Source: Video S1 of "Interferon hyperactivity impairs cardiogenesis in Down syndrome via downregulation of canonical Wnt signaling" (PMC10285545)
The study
The authors differentiate human induced pluripotent stem cells (iPSCs) from healthy donors and from people with Down syndrome and congenital heart defects into cardiac cells in culture, and compare how the two groups differentiate.

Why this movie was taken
It belongs to a pair comparing the contractile behaviour of control and Down syndrome cultures. This one should be the control line C62, on day 13 after induction by a monolayer protocol (CHIR99021 on days 0 to 1, IWP2 on days 3 to 5). Single panel, greyscale transmitted light, with no fluorescent marker visible. The fixed corner brackets, central cross and numbers 3.3, 4 and 5 are overlay marks, probably a camera framing guide; the paper does not explain them. The first frame looks degraded by video compression. Frame interval, magnification and scale are not given.

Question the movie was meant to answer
Does any part of the culture move, and if so where, how strongly and with what timing?

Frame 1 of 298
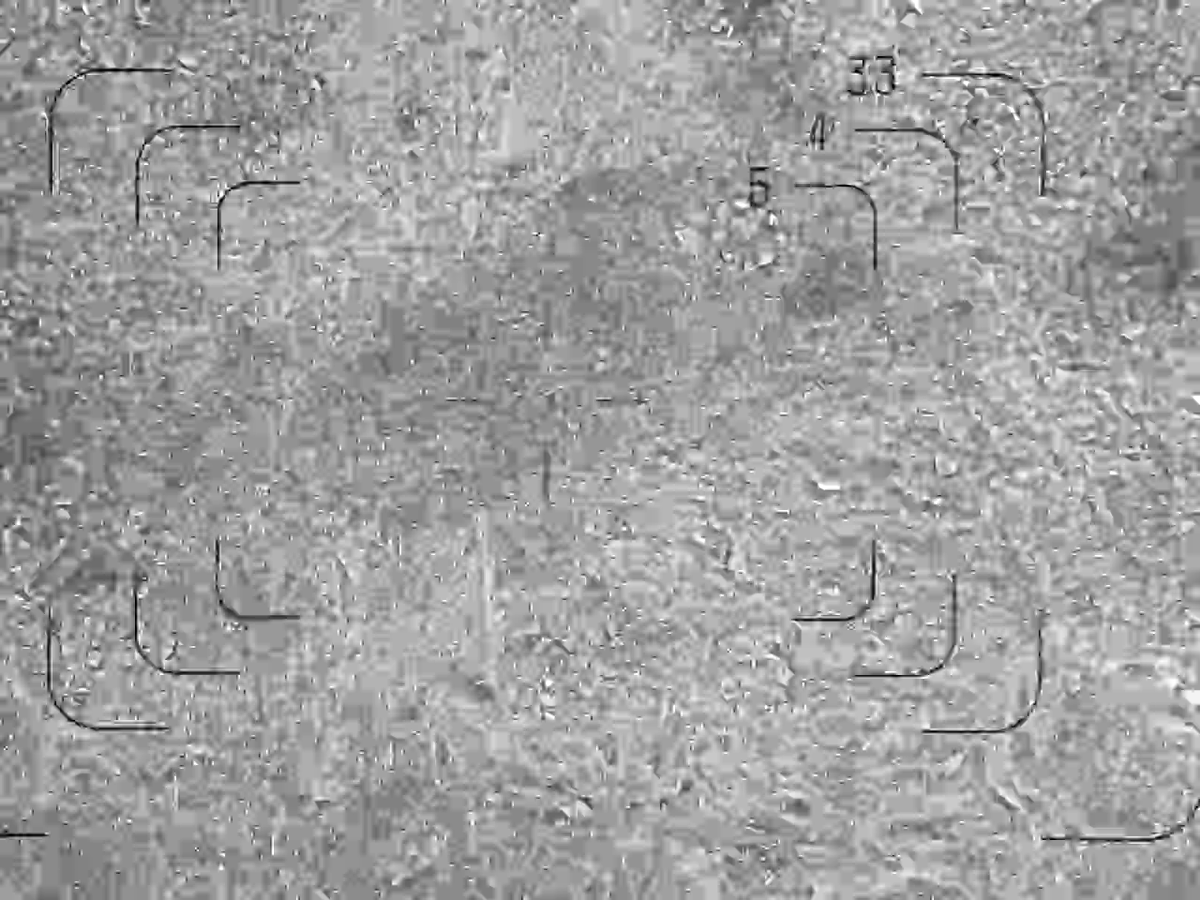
The culture is a sheet of iPSC-derived cells, probably control line C62, that should by now contain cardiomyocytes. CHIR99021 inhibits GSK3 and so activates Wnt/β-catenin signalling, which pushes pluripotent cells toward mesoderm; IWP2 then blocks Wnt secretion, which lets that mesoderm take a cardiac fate. In similar protocols, beating usually starts around days 7 to 10, so day 13 cells have often assembled working, though immature, sarcomeres.

Such cardiomyocytes commonly fire spontaneously. Depolarisation opens L-type calcium channels, calcium from outside and from the sarcoplasmic reticulum binds troponin, and myosin pulls on actin; calcium removal then allows relaxation. Gap junctions can carry the impulse between cells, while adhesions transmit the pull, so non-muscle neighbours may be dragged passively. The movie tests whether this machinery works together across the sheet, through the place, strength and timing of movement.

At this moment the cells appear to form a crowded, nearly continuous layer, with fine texture across the field and no obvious large bare area. Broad darker regions may be thicker, multilayered tissue, but compression hides cell borders. Neither cell identity nor contraction phase can be read from this single frame.

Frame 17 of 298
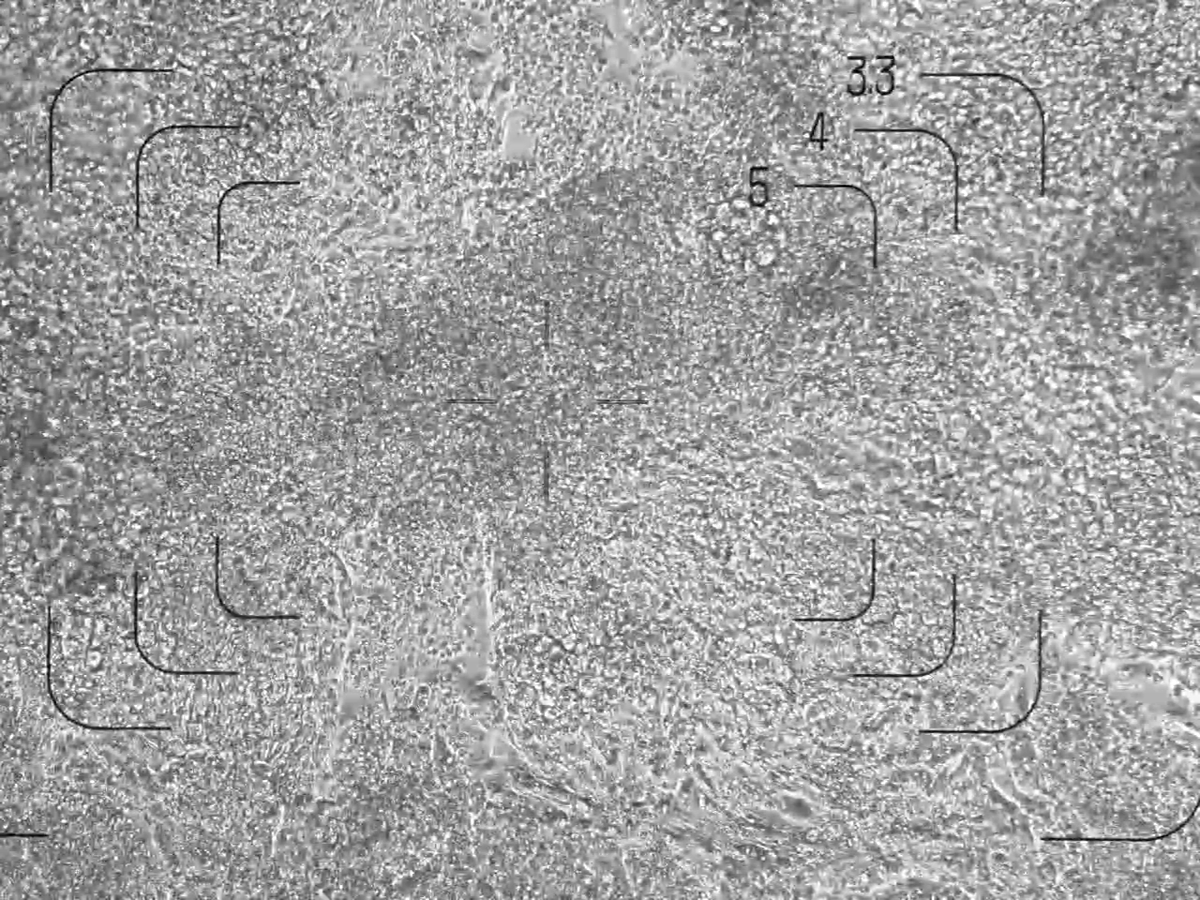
The sheet shows no detectable contraction over this interval. The cluster of rounded cells or vesicles, the upright ridge below the centre and the darker tissue band all hold their positions, and the growing detail is video compression clearing, which could still hide very small twitches. Cardiomyocytes here may be between beats, with calcium low and troponin-tropomyosin keeping myosin off actin while membrane potential drifts toward the next firing. They may equally be too few, too immature or too weak to move this tissue; a pause this short, of unknown duration, cannot separate these options.

The clearer view now shows a mixed culture. Most of it is tightly packed, small granular cells, while wavy, elongated strands run through the lower part beside a few smoother patches, probably flat cells or thin gaps. The strands could be aligned cardiomyocytes or stromal cells with matrix; shape alone cannot decide. If beating starts, such uneven tissue would probably deform unevenly, with stiffer or thicker parts moving less.

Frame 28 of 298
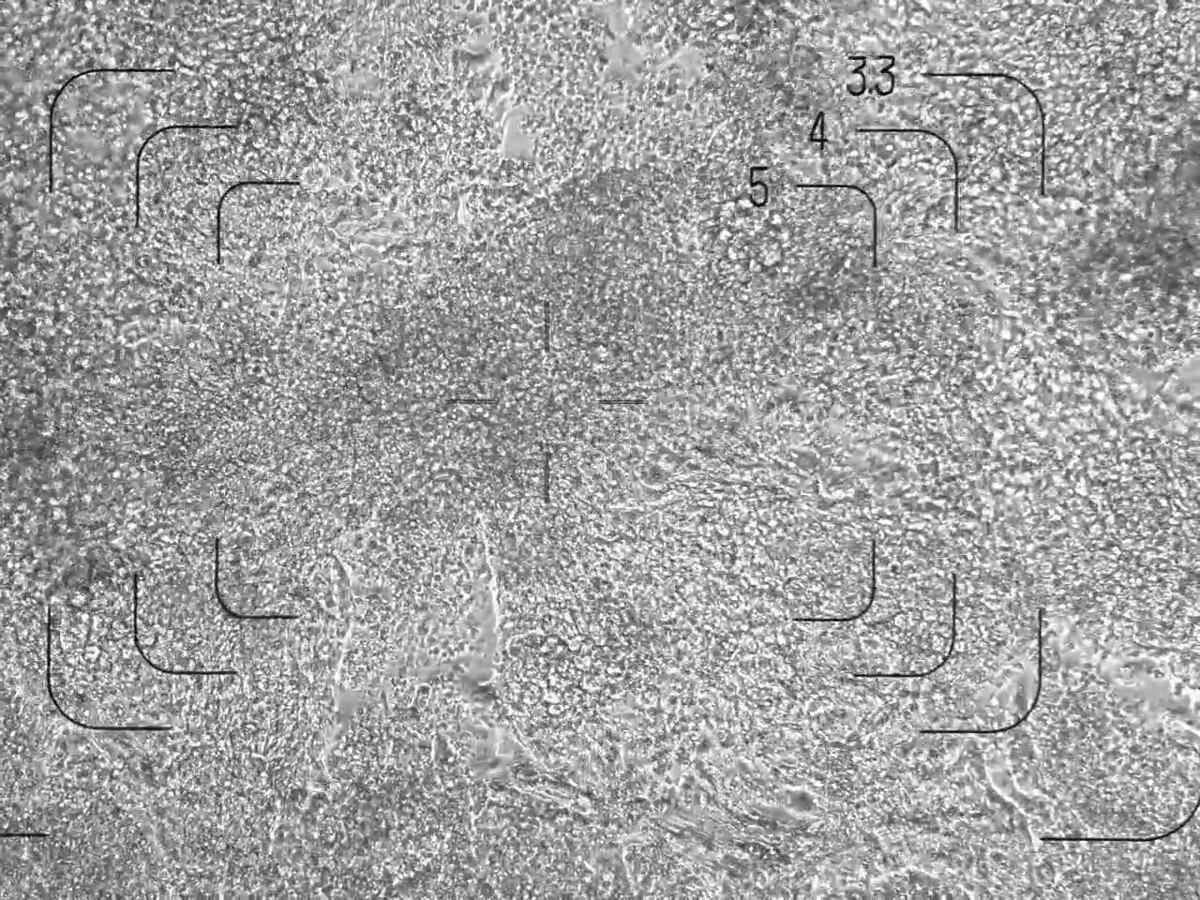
The sheet makes its first contraction, and nearly all of it takes part. The tissue holds still until about frame 26, then by frame 28 most landmarks have been displaced together while the framing marks stay fixed. Granular cells above the right-of-centre tissue slide toward it by about 0.8% of the field width, the dark oval body among the wavy strands is drawn up toward it from the opposite side by about 0.5%, and the lower left flank moves by a similar amount into a separate patch. The smooth patches near the top shift only slightly and the far right one hardly at all.

Movement toward several centres at once cannot be stage drift, and crawling would be far slower. It fits a shared action potential: calcium rises almost together in coupled cardiomyocytes and many sarcomeres shorten within about two frames. Cells with stronger contraction or weaker anchorage probably win the tug and gather inward, while the strands may be pulled passively. Relaxation to the resting shape, and a repeat, would confirm a beat; the origin of the impulse is not resolved.

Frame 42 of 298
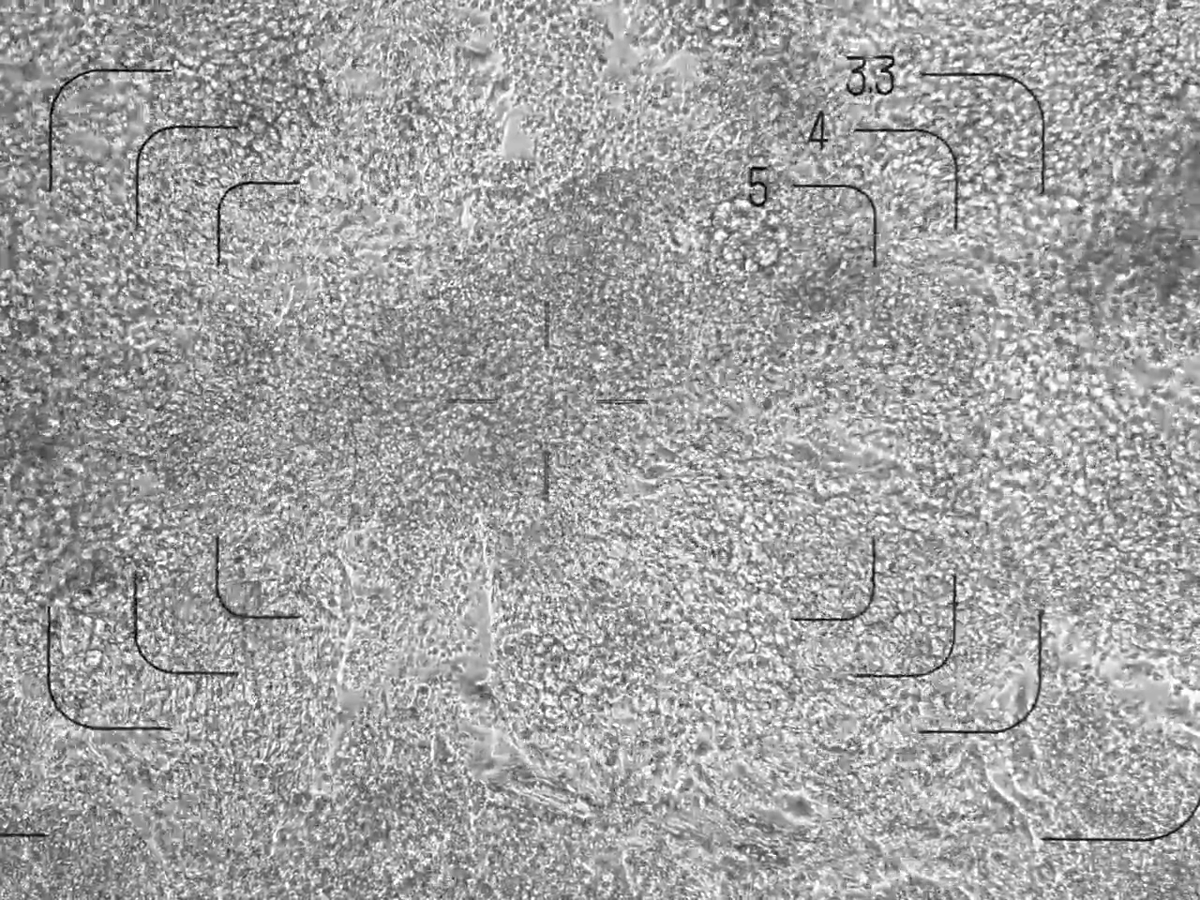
The contracting tissue completes its pull, holds, and then relaxes to its resting layout, which makes the earlier onset a beat. Shortening is nearly complete by frame 30; the cells then hold until about frame 34 and let go between 35 and 41. The dark oval body, drawn up by about 0.7% of the field width, slides back almost all the way, and so do the upright ridge and the rounded-cell cluster. Release takes longer than onset, as expected if SERCA and the sodium-calcium exchanger must clear calcium before myosin detaches; stretched neighbours and matrix probably add recoil.

Release is not simultaneous. Both flanks let go first, and the tissue around and right of the centre follows about three frames later. Meanwhile part of the right flank slides further in its contraction direction, roughly doubling its displacement, before returning. Probably the cells opposing it relaxed first while others were still pulling, so the sheet behaves as a set of linked, competing contractile patches. A second, similar cycle is still needed to establish rhythm.

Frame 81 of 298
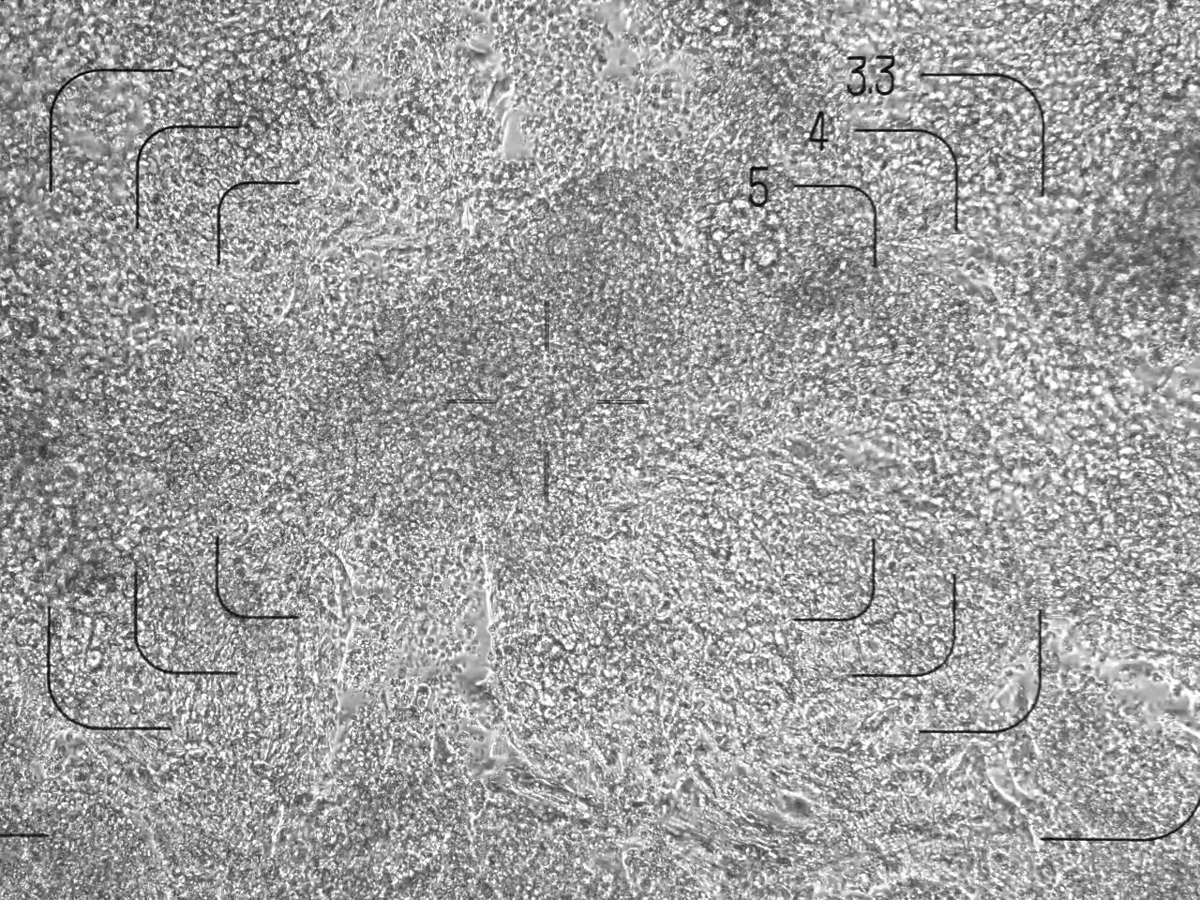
The sheet is at rest, with no second contraction. By about frame 50 the dark oval body among the wavy strands, the upright ridge and the rounded-cell cluster have settled at the positions they held before the beat, and they stay there; the gradual gain in fine texture is compression clearing. So full a return means the deformation was elastic: adhesions and matrix kept the cells in place, and nothing crawled or detached.

The cardiomyocytes are probably in diastole, with calcium low and few cross-bridges attached. In other iPSC-derived cardiomyocytes, weak inward-rectifier potassium current, HCN current and calcium release drive slow depolarisation toward the next spike; probably the same happens here, unseen. The quiet phase already outlasts the whole contraction and release, so these cells spend most of their time relaxed.

The streaky relief right of the centre persists and sharpens, so it is at least partly resting architecture. One beat alone does not establish a rhythm.

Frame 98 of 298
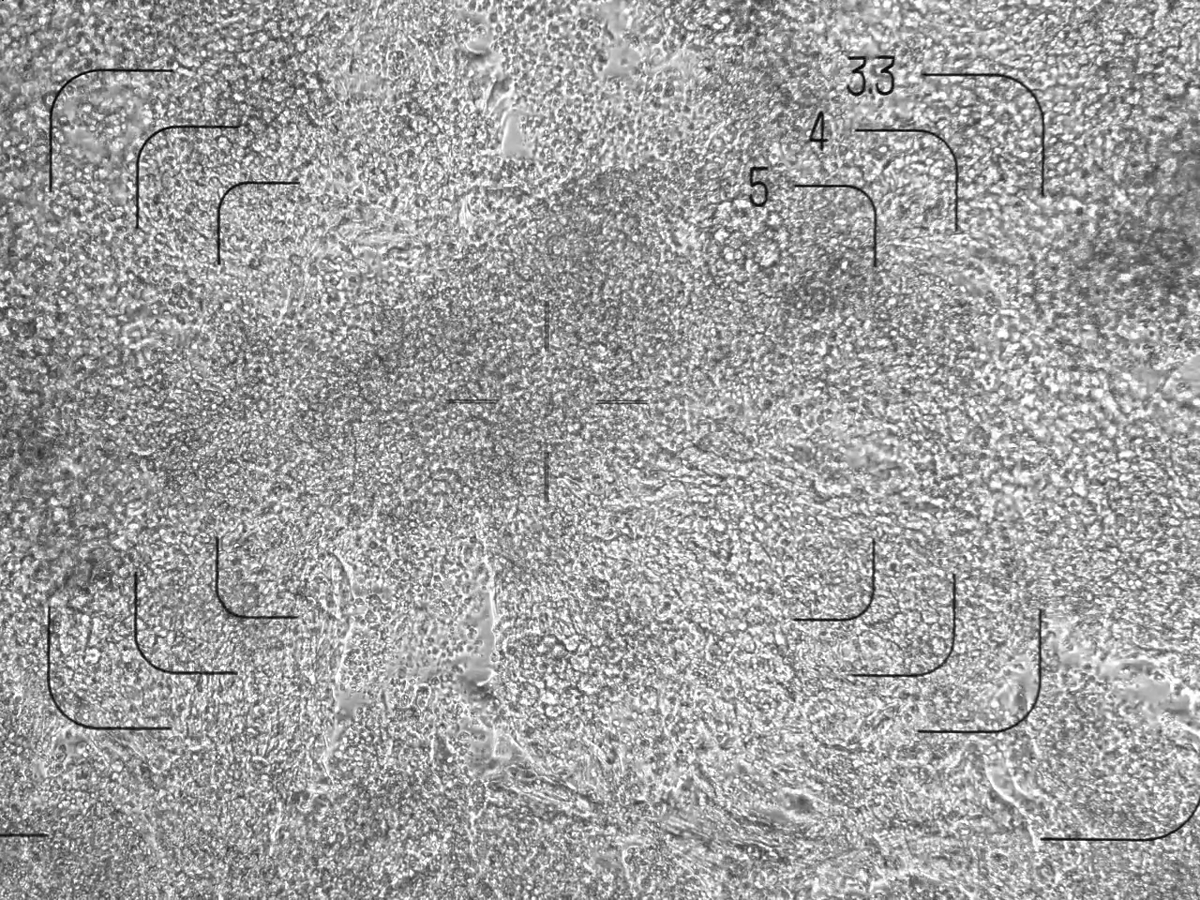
The sheet starts a second contraction. After a still period the flanks stir first, at frame 97, the left more than the right, and by frame 98 most of the sheet is moving. Cells of the lower left flank and the granular tissue right of the centre already slide toward their own patches, the dark oval body begins to rise toward the granular tissue, and the upright ridge leans the same way. The smooth patches near the top and the rounded-cell cluster have barely started.

This onset comes about 71 frames after the first, so the cardiomyocytes fire repeatedly: spontaneous depolarisation probably reached threshold and triggered calcium release and shortening in coupled cells. Activation of both flanks within about a frame suggests rapid electrical spread through gap junctions. In other iPSC-cardiomyocyte sheets, shortening begins at several sites although one electrical wave crosses the sheet, so the first cells to move need not be the pacemaker [PMC7511828]. Two onsets show repetition but cannot yet show regularity.

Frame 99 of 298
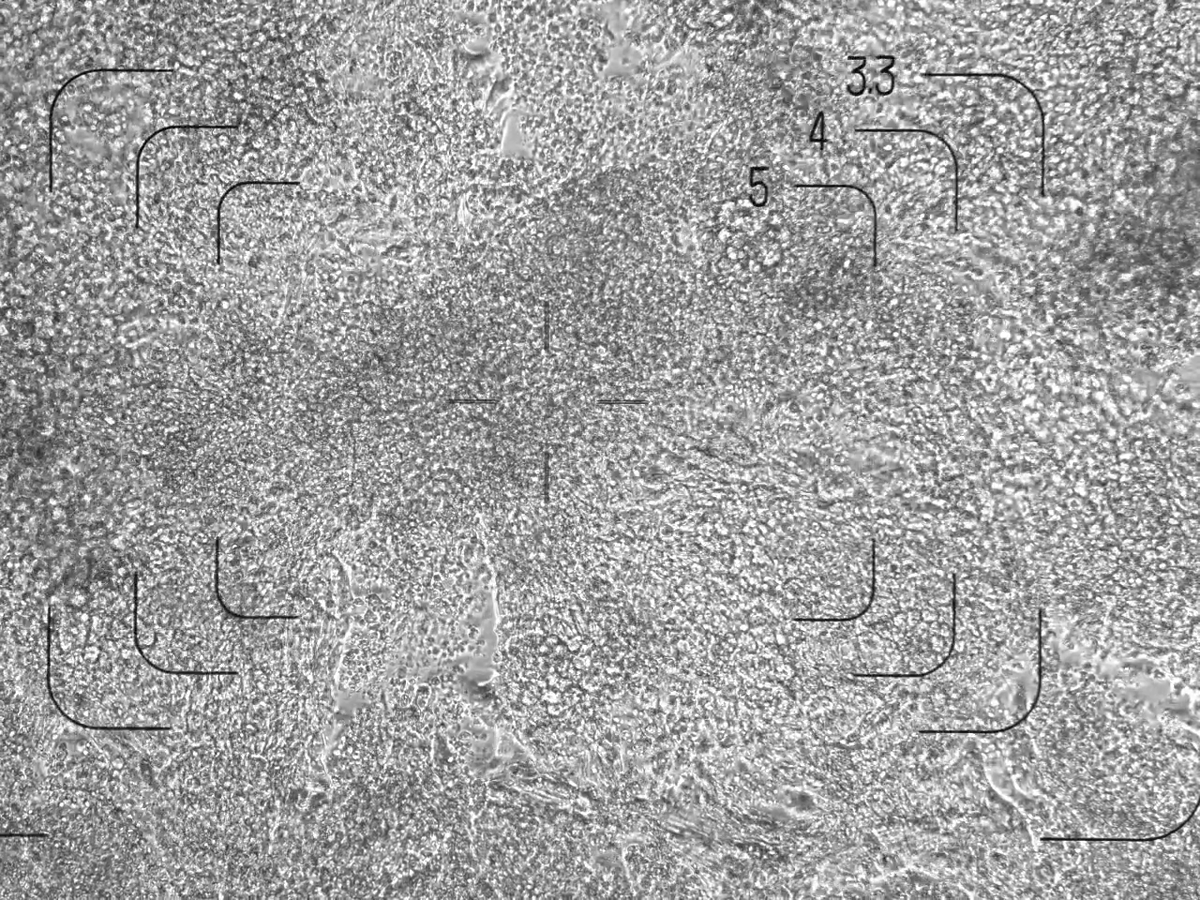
The second contraction is in its fast shortening phase. Within one frame the granular cells above the right-of-centre tissue more than double their displacement toward it, the dark oval body moves clearly up toward the same tissue from below, and the lower left flank pulls into its own patch. The rounded-cell cluster and upright ridge are now carried along too, while the smooth patches near the top move little and the far right one almost not at all. The directions repeat those of the first beat, so the same contractile areas load the same neighbours.

Underneath, calcium is probably high and cross-bridges are cycling, so cells shorten and crowd together; this crowding probably gives the sharper creases and the patch of fine parallel lines beside the upright ridge, lines too coarse to read as sarcomeres. The dark central band, lying between the patches, moves little and is probably stretched by opposing pulls. Release has not begun.

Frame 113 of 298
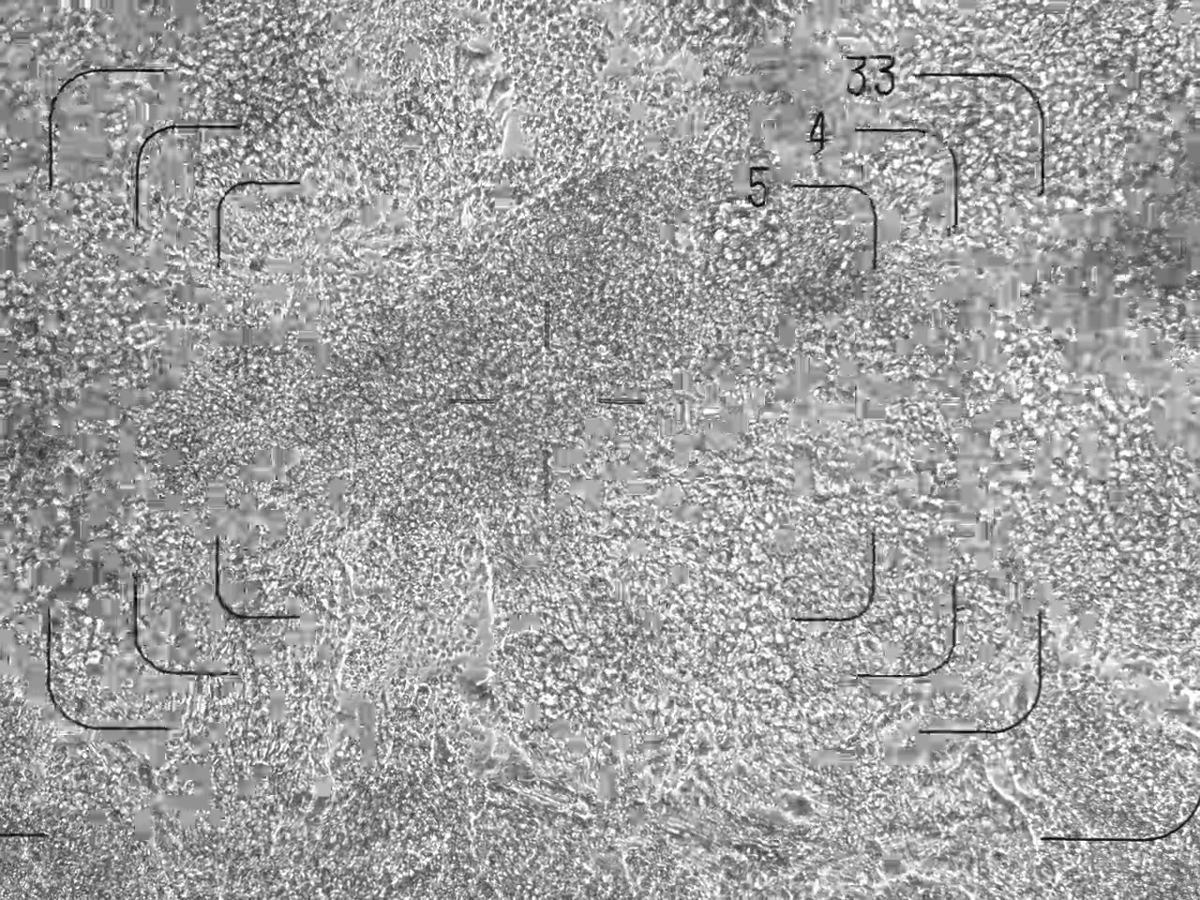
The second contraction peaks, holds and then releases. The cells finish shortening by about frame 101, stay put until about 105, and return toward rest between 106 and 113. The dark oval body, held about 0.7% of the field width above its resting place, slides back almost fully, and the ridge and rounded-cell cluster do the same, so the direction of this later movement is clearly relaxation.

Both flanks let go first, and the tissue around and right of the centre follows some three frames later, as in the first beat. Contraction therefore lasts about 9 frames at the flanks and 13 in the central and granular tissue, although it began almost together. Slower calcium removal or longer action potentials there could explain this, but so could mechanics: in other iPSC-cardiomyocyte sheets on rigid surfaces, regions with identical action potentials move differently because cells pull unequally on one another [PMC9299844]. Part of the right flank again slides further before returning, which favours such a tug between neighbours. The far right smooth patch hardly moves.

